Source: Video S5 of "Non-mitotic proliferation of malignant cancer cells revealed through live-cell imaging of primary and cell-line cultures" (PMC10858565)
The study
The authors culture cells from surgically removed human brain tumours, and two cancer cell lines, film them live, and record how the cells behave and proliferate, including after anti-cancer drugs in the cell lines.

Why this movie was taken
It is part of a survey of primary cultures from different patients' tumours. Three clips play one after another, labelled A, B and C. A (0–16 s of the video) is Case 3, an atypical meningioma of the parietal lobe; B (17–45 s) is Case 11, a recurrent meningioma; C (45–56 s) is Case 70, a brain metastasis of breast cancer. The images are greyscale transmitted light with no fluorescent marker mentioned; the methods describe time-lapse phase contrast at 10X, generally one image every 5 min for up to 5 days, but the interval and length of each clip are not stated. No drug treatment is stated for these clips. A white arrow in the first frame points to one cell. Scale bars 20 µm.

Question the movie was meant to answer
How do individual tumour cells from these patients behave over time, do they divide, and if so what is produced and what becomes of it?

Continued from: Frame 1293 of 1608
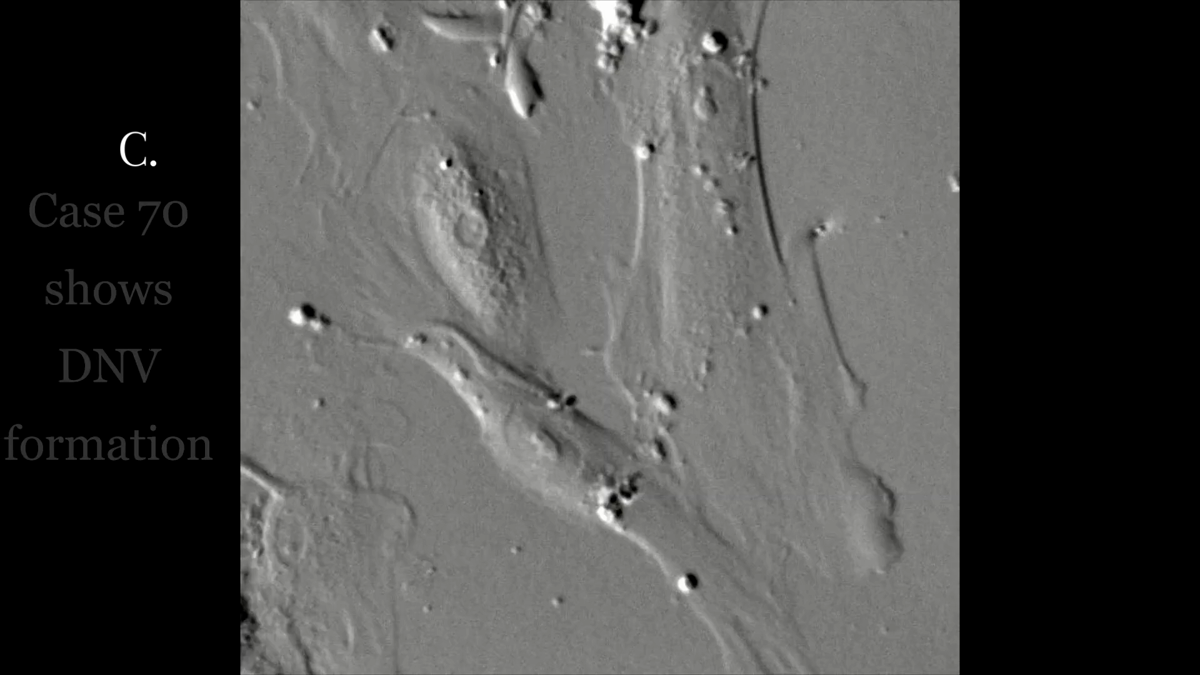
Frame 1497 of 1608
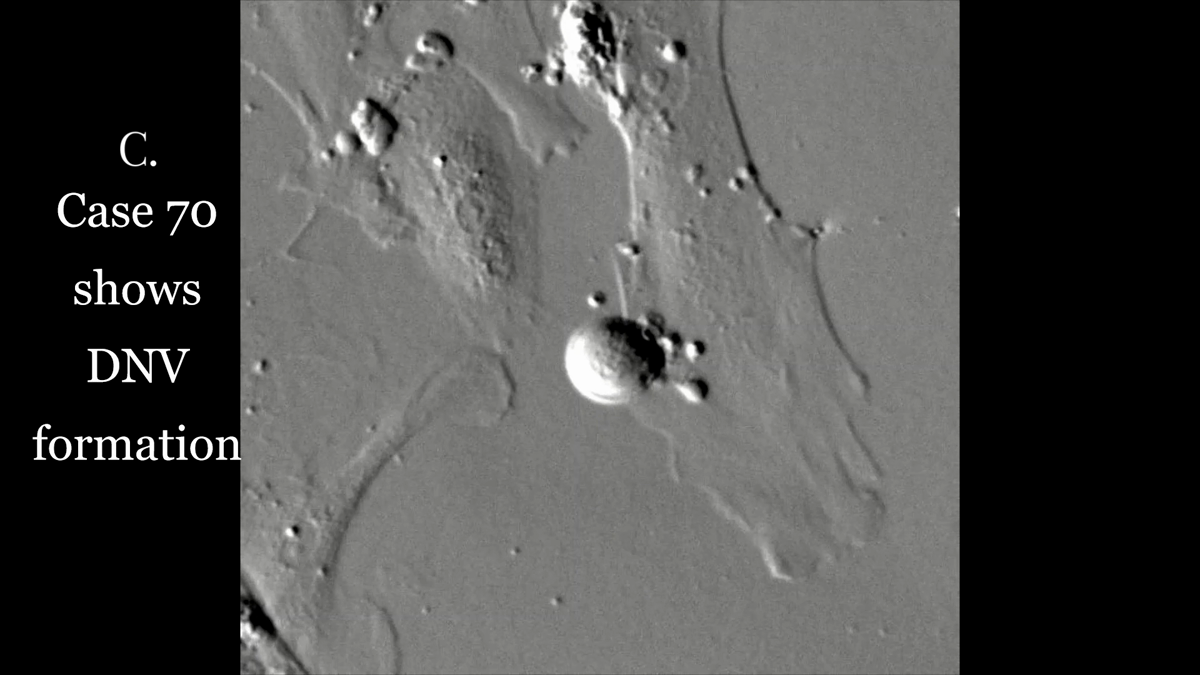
The spindle cell with the visible nucleus is probably entering mitosis. It first narrows into a taut spindle as its nuclear outline fades, then its body rounds up while two long, adherent processes stay stretched. This fits loss of adhesion and cortical actomyosin tension, with nuclear envelope breakdown probable but unresolved. The processes thin and bead. The lower one is reeled in as a club, leaving a small knob beside a smooth sphere that persists without a furrow. Injury is less likely, as the sphere shows no widespread blebbing.

The upper process ends in a branched foot that stays attached when its thread to the sphere is lost. A ragged sheet now lies there beside the flat neighbour, so rounding may have left a cytoplasmic fragment, although the neighbour's own lamella could look similar. The caption's DNV is undefined; in the authors' HeLa clips with the same label whole cells round up, so the sphere itself may be what is meant. Most beads near the sphere were already on the adjacent cell's edge, so they are not evidence of shedding. The flat neighbour keeps its nucleus-like oval, consistent with interphase.

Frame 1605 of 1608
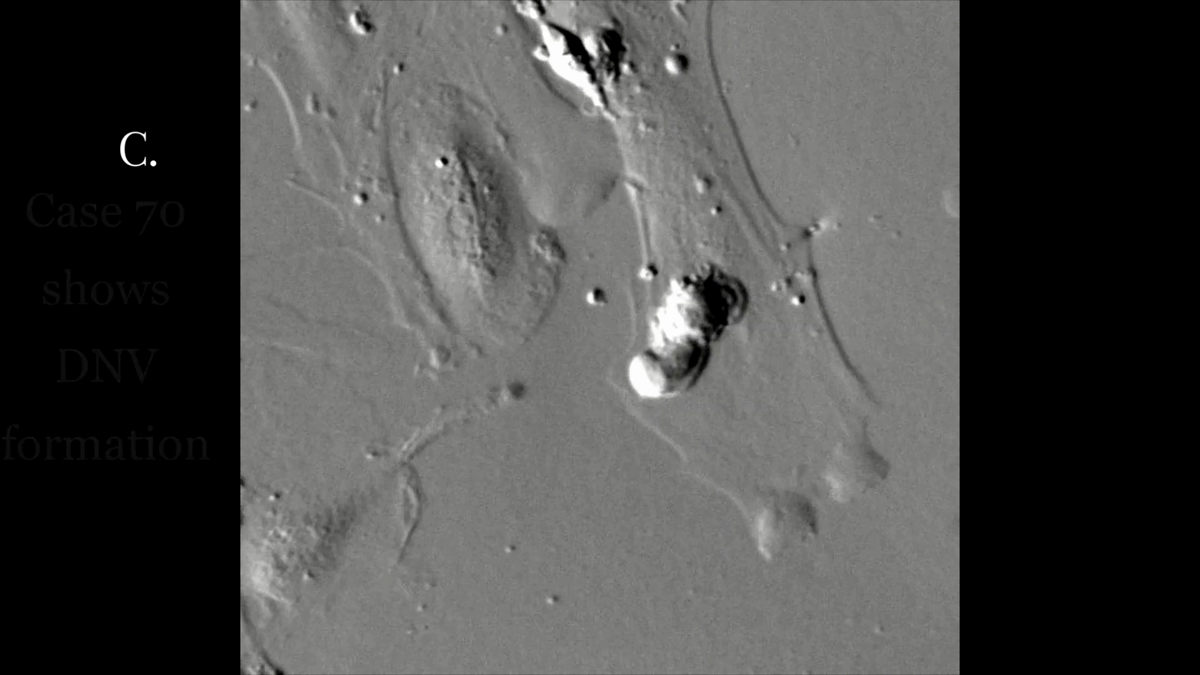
The rounded Case 70 cell abruptly ends its long hold and splits into two abutting masses, but the clip ends before viable daughters can be shown. The sphere stays smooth for most of the interval, then widens as the club beside it thickens. It next becomes a granular lobe joined by a narrow neck to two refractile ones, which resolve into two masses of broadly similar size across a narrow waist. They stay pressed together, one knobbly and blebbing, the other smoothing. Cytokinesis with polar blebbing fits this best; multipolar division and apoptosis remain possible, as neither nuclei nor respreading is visible.

The granular lobe briefly reaches a neighbour's fan-ended process, which shrinks to a beaded strand as that cell draws back its body. Contact may have contributed, but the withdrawal had already begun. The ragged sheet left at the old foot narrows to a thin strip along the flat neighbour's edge, as expected of a retracting sheet or inert remnant. On that neighbour's other side, a separate smooth lamella advances between the flat cells, probably pushed out by a cell beyond. A granular knob appears on the flat neighbour's edge. It could be shed material or local ruffling; its origin is unresolved.

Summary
These adherent tumour-derived cells alternate between spreading, driven by actin protrusion and adhesion, and rounding, driven by actomyosin tension. Times are video times, because real intervals are not given.

In Case 3, the arrowed cell contracts by about 7 s (frame 213). A blebbing ball then lies near its place and a smooth sphere sits on its strand, so its fate is uncertain. The sphere splits into two comparable bodies at about 13 s (379–394), which draw together (421) and respread (493). The ball joins a granular clump.

In Case 11, a large spindle cell moves its body and visible nucleus along its axis (569–709), then rounds by about 27 s (789), leaving a slender, nucleus-like-bearing body behind. The sphere blebs and deforms (909–961), then splits into two similar masses at about 35 s (1001). They press together, separate again, and both respread around one core (1041–1161). By about 45 s (1293) they are settling, with one probable nucleus visible.

In Case 70, a spindle cell rounds by about 52 s (1497), then splits into two abutting masses as the clip ends at about 56 s (1605).

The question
The movie answers this partly. All three cultures show the same sequence: a spread cell rounds, holds a smooth sphere, then splits into two similar-sized, blebbing masses. Division is the best reading, although rounding alone does not prove mitosis, since interphase cells that lose adhesion can round in a similar way (PMC10165398). The products respread in Case 3 (493) and Case 11 (1121–1161), but two daughters and one binucleate cell cannot be told apart; Case 70's outcome is not shown (1605). The captions announce DNVs without defining them. The authors' arrows on both Case 11 masses, and whole rounded cells in their HeLa clips with the same label, suggest that the rounded and split masses are meant. The separately arrowed slender body is probably their shed product, but it migrates like a nucleated cell and its origin was hidden. The granules beside it trace to the large cell's old tether.

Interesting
1. The slender body emerges as the large cell withdraws (709–789), remodels its end after its thread breaks (961), then moves its nucleus about one nuclear length past a stationary clump (1161–1293). It could be a previously overlapping cell, which I favour, or an unusual bud. Confidence is moderate. Labelling cells mosaically, with histone and membrane reporters, and imaging in three dimensions before rounding would show its parentage.

2. Violent blebbing precedes respreading in Case 3 (379–493) and Case 11 (909–1161), so blebbing alone need not mean death. An unstable mitotic cortex could explain it. The sequence is clear but the cause uncertain. Histone, myosin II and caspase reporters, with brief myosin inhibition, would separate faulty cytokinesis from injury.

3. The small dark cell's body travels along its long process and later returns (869–1241), so its nucleus may shuttle inside a fixed track. I am fairly sure of the reversal, not of the mechanism. Imaging nucleus, microtubules and adhesions while inhibiting dynein or myosin II would test which motor moves it.

